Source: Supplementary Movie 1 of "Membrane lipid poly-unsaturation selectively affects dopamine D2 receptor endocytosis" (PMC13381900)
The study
The authors enrich the membranes of cultured cells with polyunsaturated fatty acids (DHA or DPA) and test what this does to trafficking of the dopamine D2 receptor (D2R) after agonist stimulation.

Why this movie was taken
It is the control of a set of three (ethanol carrier, DHA, DPA); the treatment is not printed in the frames and is taken from the file order and supplement description. Live HEK-293 cells express D2R tagged with superecliptic pHluorin (SEP, a GFP variant fluorescent at extracellular pH 7.4 but not at pH 5.5), GRK2 and β-arrestin2-mCherry. Left: SEP-D2R; right: β-arrestin2-mCherry, same field, both in grey. TIRF microscopy shows only the plasma membrane and the nearest ~100 nm. The methods give one image every 2 s for 10 min, with agonist added at 120 s; the label "+QPL" marks quinpirole, a D2R agonist (10 µM). Scale bar probably 5 µm (as in the matching figure).

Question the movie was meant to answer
Does the distribution or brightness of receptor and β-arrestin2 at the cell surface change when agonist is added, and if so how and when?

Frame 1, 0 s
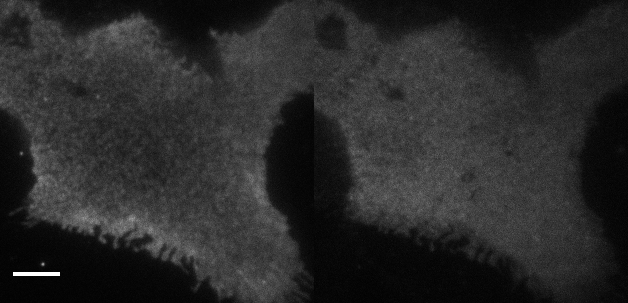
D2R, a Gi/o-coupled dopamine receptor, sits in the plasma membrane of these HEK-293 cells with its SEP tag facing the medium, so its signal reports mainly surface receptor. When agonist binds, D2R activates G proteins and also engages GRK2 and β-arrestin2. β-arrestin2 leaves the cytosol, binds the receptor, uncouples it from G proteins and, in many GPCRs, links it to clathrin and AP2, so that both gather in coated pits before endocytosis. For many receptors GRK phosphorylation is essential for this, but D2R is an exception: in HEK293 cells GRK2 strengthens arrestin recruitment, yet a D2R lacking all its phosphorylation sites still recruits arrestin and internalizes (PMC10605370). The experiment will test the sequence with quinpirole; as the ethanol-carrier control, this cell should show it without added fatty acids.

The system is now at rest. D2R is spread over the adherent membrane and its finger-like edge protrusions, with fine mottling and only a few brighter specks, so there is little sign of receptor clustering. β-arrestin2 is similarly even, without distinct puncta even in the close-up, as expected for a cytosolic protein seen in the thin layer above the glass and not recruited to receptors. One dark patch is shared by both proteins, probably where the membrane lifts off the glass; small gaps mainly in β-arrestin2 may be organelles that exclude cytosol.

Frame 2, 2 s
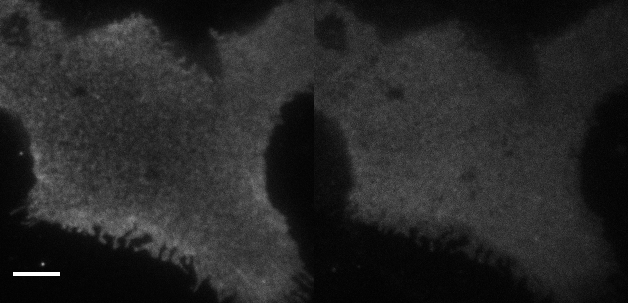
The system stays at rest: neither protein has redistributed in these 2 s, as expected well before the scheduled agonist addition. D2R keeps its finely mottled spread over the adherent membrane and edge protrusions, and β-arrestin2 remains diffuse without puncta, so there is still no sign of arrestin being recruited to receptors.

β-arrestin2 dims by about 15% across the whole footprint while D2R falls only about 3%. A uniform drop in one protein, with no local rearrangement, does not look like arrestin leaving the membrane, and a focus change should have dimmed D2R as well. It is more likely mCherry adjusting to the onset of illumination, since mCherry is known to enter reversible dark states (PMC3821618), or a start-up change in its excitation. The gaps in its signal stay in nearly the same places, which fits membrane lifted off the glass or slow-moving organelles that exclude cytosol. Recruitment should therefore be judged by new puncta, or by a clear rise in arrestin that exceeds any change in D2R.

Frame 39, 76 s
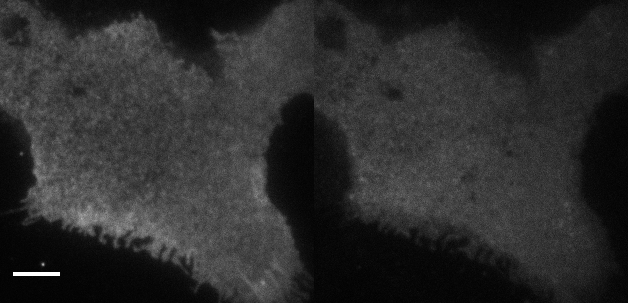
The system is still in its unstimulated state, with no agonist label yet. D2R remains finely mottled and does not gather into puncta. Its signal rises gradually, by about a fifth over the whole footprint and by about a third under the cell's centre, so that region contrasts less with the brighter margin. After its opening drop, β-arrestin2 also rises by about a tenth. Because both proteins rise without rearranging, the ventral membrane is probably settling closer to the glass, or the focus is drifting, rather than new receptor being delivered. The edge protrusions shift only slightly, consistent with ordinary actin-driven remodelling.

β-arrestin2 stays mostly diffuse, but from about 44 s faint specks appear at different places. One is unmistakable: near the upper centre a spot at about 64-72 s changes brightness from frame to frame, peaks at 68 s and shifts slightly, with no D2R partner. A single bright, flickering, mobile spot fits an arrestin-bearing vesicle or small aggregate moving near the membrane; a brief visit to the membrane or a coated pit is also possible. Such spots are rare, so basal recruitment is low, perhaps not zero, and a quinpirole response must clearly exceed it.

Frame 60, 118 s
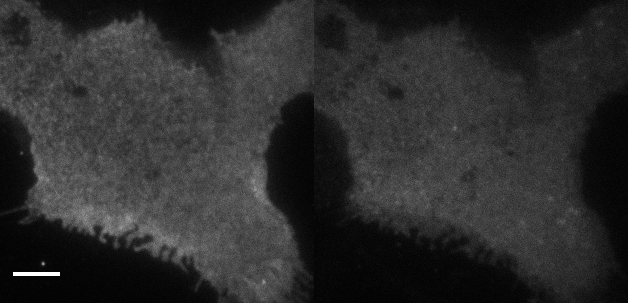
The system reaches the end of its unstimulated baseline with D2R still dispersed: no agonist label is shown, and the receptor keeps its fine, shifting mottling without forming puncta. Its signal continues to creep up slightly, including in the brighter band behind the edge protrusions, so the ventral membrane is probably still settling.

β-arrestin2 is mostly diffuse, with a few isolated basal spots. One bright spot is visible at 84-86 s and gone by 88 s. Another, toward the cell's lower flank, appears at about 82-84 s, shifts by roughly a micrometre, settles at about 96 s, brightens and at times looks elongated or split in two, then vanishes between 114 and 116 s. Neither has a D2R partner. A coated pit normally stays in place, so a moving, changing object that lasts some 30 s and carries no visible receptor is more likely a vesicle or small aggregate near the membrane, although arrestin at a pit without visible D2R enrichment is not excluded. A small speck nearer the centre appears at 118 s. A quinpirole response should therefore appear as many fixed puncta, shared with D2R, not isolated ones.

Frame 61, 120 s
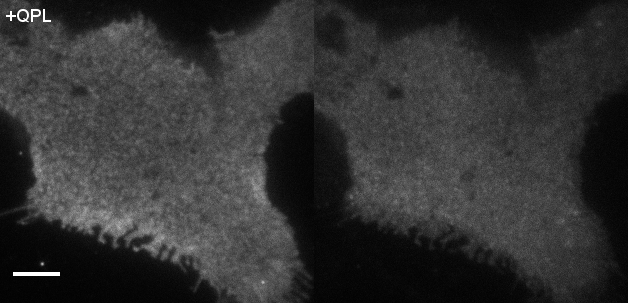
Quinpirole is now marked as added, and the response is at most just beginning. D2R is still dispersed and finely mottled without visible new puncta, and β-arrestin2 still looks diffuse; the basal speck near the cell's centre has gone. At the places that later become puncta, however, arrestin is on average already slightly more concentrated than before, so the first agonist may have reached the cell within this 2 s frame. That would be quick but reasonable for a medium change followed by arrestin binding to active receptor. G-protein activation, which could be under way, is reported by neither label.

Both proteins also brighten at once over the whole footprint, D2R by about a tenth and β-arrestin2 somewhat more, and D2R's edge protrusions look sharper. A step shared by two different labels points mainly to the addition moving the membrane or focus. A pH change could brighten SEP but would hardly explain mCherry. This step needs no new receptor at the surface and should not be counted as recruitment; only the slight extra concentration of arrestin may be.

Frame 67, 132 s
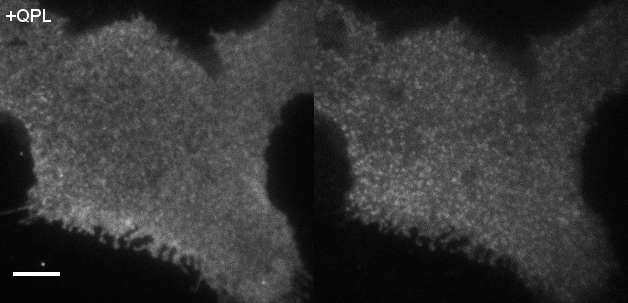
Quinpirole-activated D2R is now recruiting β-arrestin2 from the cytosol to the membrane, and both gather at the same places. Arrestin becomes visibly grainier from 122 s, and by 132 s it forms many puncta across the footprint, brightest toward the left and lower margins. Its total signal near the glass keeps rising while D2R's stays level, which shows net arrival of arrestin. The likely cause is active D2R binding arrestin, with the added GRK2 strengthening the interaction; for D2R this does not require phosphorylation of the receptor (PMC10605370). So many fixed sites lighting up together suggests coated pits that already existed, but there is no clathrin marker to confirm it.

D2R is harder to see because its puncta stand on an abundant diffuse pool, with only faint clusters visible near the left edge at about 130-132 s. Averaged over the arrestin sites, however, D2R starts concentrating from about 122-124 s, and by 132 s it is roughly halfway to the level it reaches a minute later. Receptor and arrestin thus accumulate almost together, with D2R only a few seconds behind. This is recruitment and clustering, not demonstrated endocytosis.

The shared dark patch fades abruptly in both proteins by 122 s, probably because the membrane settled or the focus shifted at addition.

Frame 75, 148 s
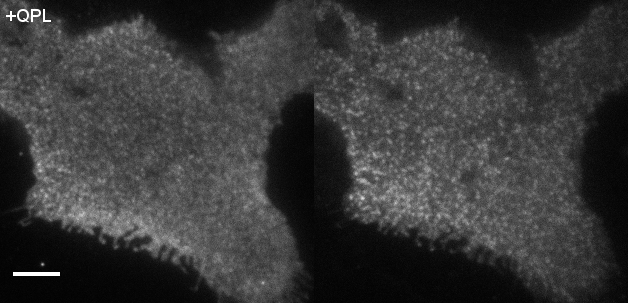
D2R and β-arrestin2 continue to concentrate at shared sites, and the receptor's clusters now become visible. β-arrestin2 puncta brighten against their surroundings and become distinct across most of the footprint, still strongest near the left and lower margins, where some form short rows by about 140-148 s. Many sites persist while gaining signal, as expected if active receptors keep capturing arrestin at fixed coated pits. The rows may be neighbouring pits too close to resolve, or pits ordered by adhesions or membrane folds. Total arrestin near the glass also rises by about a tenth in these 16 s while total D2R hardly changes, so arrestin is still arriving from the cytosol whereas receptor is only being regrouped within the membrane.

D2R becomes clearly grainier, with small puncta at the left and upper margins by 148 s. Its puncta coincide with arrestin puncta once the small offset between the two images is allowed for. The diffuse pool remains large, especially toward the right, so clustering is partial and uneven. Dispersed receptors probably diffuse into pits and are held there by arrestin's links to clathrin and AP2. Internalization is still not shown.

A dark patch shared by both proteins becomes clearer again, so the earlier fading was probably a temporary change in focus or membrane contact, not lasting settling.

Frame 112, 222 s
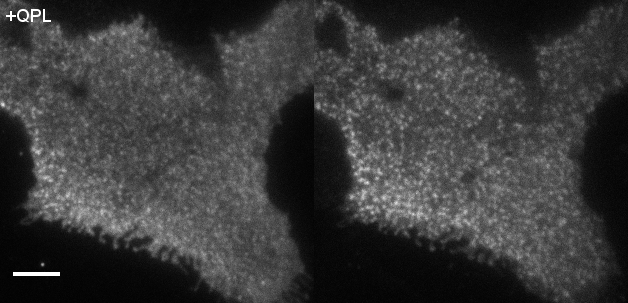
The response is now consolidating: D2R and β-arrestin2 remain gathered at the same sites, and both finish most of their build-up. Arrestin puncta strengthen until about 172 s, then change little overall, remaining dense and standing out from the signal between them. This suggests that recruitment is nearing a balance between arrestin arriving at and leaving sites, although mCherry bleaching could hide a slow further rise.

D2R clusters strengthen in parallel, only a little more slowly, with a further small gain by about 204-222 s, when they are also apparent farther right, where the receptor was smoother at 148 s. Some 85% of D2R clusters lie within about a quarter of a micrometre of an arrestin punctum, against about 13% expected by chance, so these are shared structures. Active receptors are probably still diffusing into arrestin-rich coated pits and being held there. A large diffuse pool remains, so capture is incomplete; some receptors may lack agonist or arrestin, or pit capacity may be limiting.

D2R shows no overall loss from the surface. Endocytosis balanced by recycling would also be compatible with this.

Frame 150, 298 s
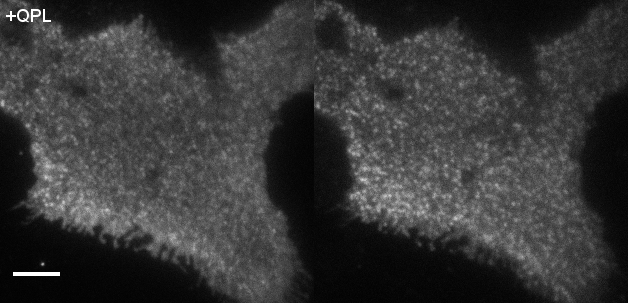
The response has moved from build-up to a sustained phase: D2R stays partly clustered and β-arrestin2 stays recruited about three minutes after quinpirole was added. Dense arrestin puncta persist, still strongest near the left and lower margins, so quinpirole probably keeps enough receptor active to hold arrestin at the membrane while individual molecules exchange. The sites themselves are partly renewed: the arrangement of puncta gradually becomes less like the earlier one while their overall density is kept, so some structures last for minutes as others appear or disappear. That fits a mixture of long-lived and turning-over coated pits.

D2R clusters remain in the same regions and keep nearly the same contrast, with much receptor still diffuse, especially toward the right, so the gathering seen up to 222 s has stopped. Arrestin puncta lose a little contrast toward 298 s; slight defocus, arrestin release or loss of some pits by endocytosis cannot be told apart. D2R dims by only a few percent, which does not demonstrate net internalization.

A second small dark patch near the centre, shared by both proteins, varies in depth, probably as the membrane shifts relative to the glass.

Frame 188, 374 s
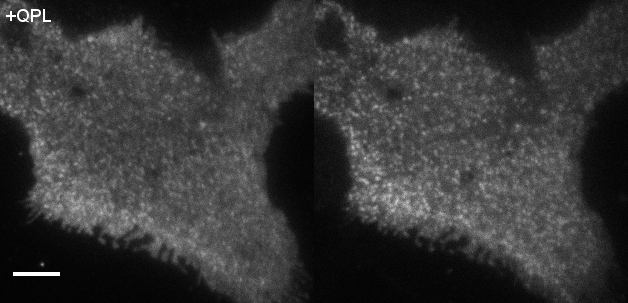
The system remains in its sustained, agonist-driven phase: D2R stays clustered to almost the same degree while β-arrestin2 puncta begin to soften. Arrestin still forms dense puncta about four minutes after quinpirole, strongest at the left and lower margins, so active receptor is probably still holding it at the membrane. The puncta stand out a little less, whereas total arrestin near the glass falls by only a few percent. Bleaching would dim puncta and surroundings in proportion, so it does not explain this; some arrestin may be redistributing from compact sites to the membrane or cytosol between them, or the puncta may be less sharply focused.

D2R clusters near the lower left margin appear slightly fainter mainly because D2R there dims by a few percent overall; their contrast with the diffuse pool hardly changes. Some clustered receptor may be entering endocytic vesicles, where acidification or departure from the TIRF layer would dim SEP, but bleaching would give the same small loss. Clusters persist elsewhere, including a brighter D2R spot right of centre that was most distinct at about 320 s, and much D2R remains at the surface, so net internalization is possible but modest and unproven.

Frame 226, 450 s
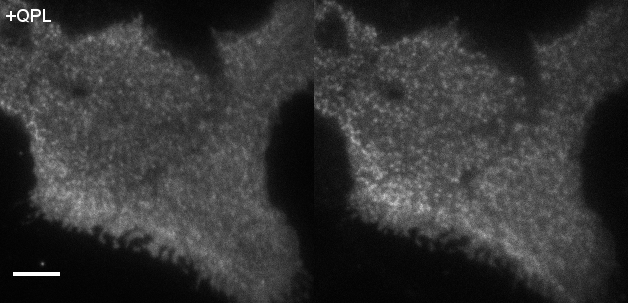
The response now loses some of its clustering: D2R and β-arrestin2 puncta both become less distinct from their surroundings, though both remain well above the resting state, about five and a half minutes after quinpirole. D2R contrast along the left and lower left margins falls by roughly an eighth, most of it between about 374 and 420 s, and clusters are still visible along the left edge. The bright D2R spot noted right of centre is no longer distinct; one spot cannot show whether its receptors were internalized or dispersed.

Arrestin puncta soften by about a tenth in parallel, at sites that still match the D2R clusters as well as before. Total arrestin near the glass is almost unchanged, so bleaching is not the reason; arrestin and receptor may be partly dispersing from the pits, or filled pits may be leaving as vesicles while arrestin stays bound elsewhere. The speck outside the cell dims without becoming wider, so defocus is not obvious, although movement of the cell's own membrane relative to the glass could still contribute. D2R dims by several percent overall and more along the lower edge. Some net internalization is therefore possible, but bleaching is an equal alternative and much D2R remains at the surface.

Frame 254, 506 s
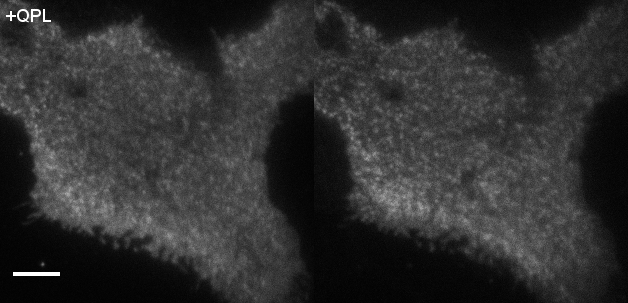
The response remains in its sustained phase: β-arrestin2 is still gathered in puncta more than six minutes after quinpirole, and D2R stays clustered with it. Arrestin's signal falls by about 8%, most of it in a drop at 466-470 s that affects puncta and the signal between them alike while D2R changes little. A sudden, proportional, cell-wide fall in one label is more likely an excitation or detection change than arrestin leaving the membrane, because release from pits would have lowered the contrast of the puncta. That contrast declines only slightly, mainly along the lower left margin, so some local dissociation or endocytosis of pits remains possible. Enough puncta persist to suggest that active D2R still holds arrestin at the membrane.

D2R's loss of clustering has largely levelled off. Its lower left margin stays rather smooth, without clear recovery, while small clusters persist along the left edge and become slightly more distinct along the upper edge. Overall D2R signal falls only a few percent, so surface receptor shows no marked net loss in this interval, although internalization balanced by recycling would look the same.

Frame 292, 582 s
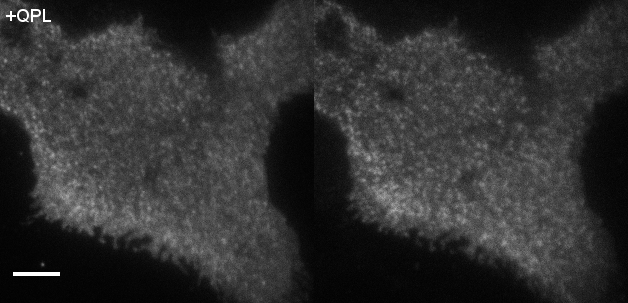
The system holds its sustained phase to nearly eight minutes after quinpirole: β-arrestin2 remains in dense puncta across the footprint, still strongest at the left and lower margins, and D2R stays partly clustered at the same sites within a large diffuse pool. Continued agonist probably keeps enough receptor active for arrestin to rebind as individual molecules exchange. Arrestin signal is almost level, and its puncta keep or slightly regain contrast, so recruitment is not collapsing.

D2R along the lower left margin dims slightly, yet its graininess recovers part of what it lost: it is low until about 544 s, then increases by 560-582 s, while small clusters persist along the left edge. This partial recovery shows that clustering is not running down irreversibly and fits turnover of sites or movement of the membrane relative to the glass; the earlier smoothing is therefore weak evidence for endocytosis.

Overall, this cell shows rapid arrestin recruitment, partial D2R clustering at the same sites only seconds behind it, and then persistence. Surface D2R falls gradually and modestly, which bleaching could explain; internalization partly balanced by recycling or delivery remains possible.

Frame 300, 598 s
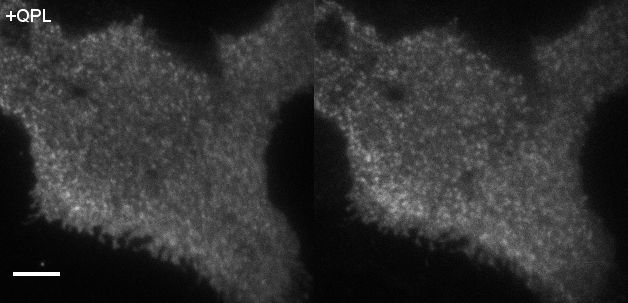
The system ends the recording still in its sustained, agonist-driven phase, with no clear redistribution over these 16 s. β-arrestin2 keeps its dense puncta, strongest at the left and lower margins, and D2R stays partly clustered along the same edges within a large diffuse pool. Arrestin brightens by nearly a tenth over the whole footprint between 590 and 592 s without D2R changing or puncta gaining contrast, so this is probably a change in excitation or detection and not new recruitment. One arrestin punctum at the left margin looks more striking for that reason; D2R is concentrated at the same site, and both were already so at the start of the interval. The remaining D2R spots that brighten near the lower left margin are no more than frame-to-frame flicker.

Arrestin recruitment therefore outlasts its rapid onset by nearly eight minutes, probably because quinpirole remains present and keeps receptors active and able to rebind arrestin. Without agonist washout, the movie cannot show how quickly this assembly would reverse. With no marker for coated pits or internalized receptor, it also leaves open how much clustered D2R is actually endocytosed.

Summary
D2R sits in the plasma membrane and, when quinpirole activates it, binds β-arrestin2, which can link it to clathrin-coated pits. GRK2 strengthens this binding, but for D2R receptor phosphorylation is not required (PMC10605370). From 0 to 118 s, D2R was dispersed and finely mottled, and β-arrestin2 was diffuse apart from a few isolated spots, so basal recruitment was low; both signals crept up, probably as the membrane settled on the glass. Quinpirole was marked at 120 s. β-arrestin2 became grainier by 122 s, formed many puncta across the footprint by 132 s and strengthened until about 172 s. D2R gathered at the same sites from about 122-124 s, only some 5 s behind arrestin on average, although its clusters became easy to see only at 130-148 s because much receptor stayed diffuse. Both proteins then stayed clustered until 598 s. Puncta of both lost some contrast, mainly between about 374 and 450 s, and D2R graininess at the lower left margin partly recovered after 544 s. Active receptor probably kept recapturing arrestin, presumably at coated pits, although no clathrin marker confirms these sites.

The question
The movie answers most of this. Redistribution is clear: β-arrestin2 changes from diffuse (118 s) to dense puncta within about 12 s of the label (132 s), and D2R clusters partially at the same sites, reaching half of its early rise at about 137 s against 132 s for arrestin. Both patterns persist at 598 s. Brightness also changes. Arrestin near the glass rises by about half or more from 118 to 222 s, background subtracted, while D2R rises by only about 15%, mostly in a step shared by both labels at addition; arrestin therefore arrives from the cytosol, whereas D2R mainly regroups within the membrane. After 222 s D2R falls gradually by nearly a fifth, more along the lower edge. Arrestin falls by a similar amount at its lowest, partly in a sudden step at 466-470 s that leaves D2R unaffected and is probably instrumental. Without a bleaching reference, the D2R loss cannot be assigned to endocytosis. This is one cell, without a vehicle addition in the same movie; it cannot show any fatty-acid effect. The paper's separate pH-switching movie shows more acid-resistant D2R spots after quinpirole, as expected for internalized vesicles, so endocytosis is plausible here too.

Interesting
First, a few β-arrestin2 spots appear before quinpirole, one lasting about 30 s. The spots are real, but they have no D2R partner, and the longest-lived moves about a micrometre and changes shape, so I think vesicles or aggregates more likely than arrestin at coated pits. Clathrin and endosome markers, and cells without D2R or added GRK2, would test this.

Second, arrestin puncta become visible before D2R clusters, but most of this delay is visual: at the arrestin sites D2R rises almost at once and only slightly more slowly. This suggests that receptor and arrestin reach the sites largely together, though a few seconds' lead of arrestin could be real, or could come from the large diffuse D2R pool. Dual-colour single-molecule tracking, lower D2R expression and a clathrin-binding-deficient arrestin could separate these.

Third, puncta of both proteins are strongest at the left and lower margins, where D2R was already somewhat brighter at rest. Receptor density, pit density or closer glass contact could explain this. The pattern is clear, its cause uncertain; membrane and clathrin markers would provide normalization.

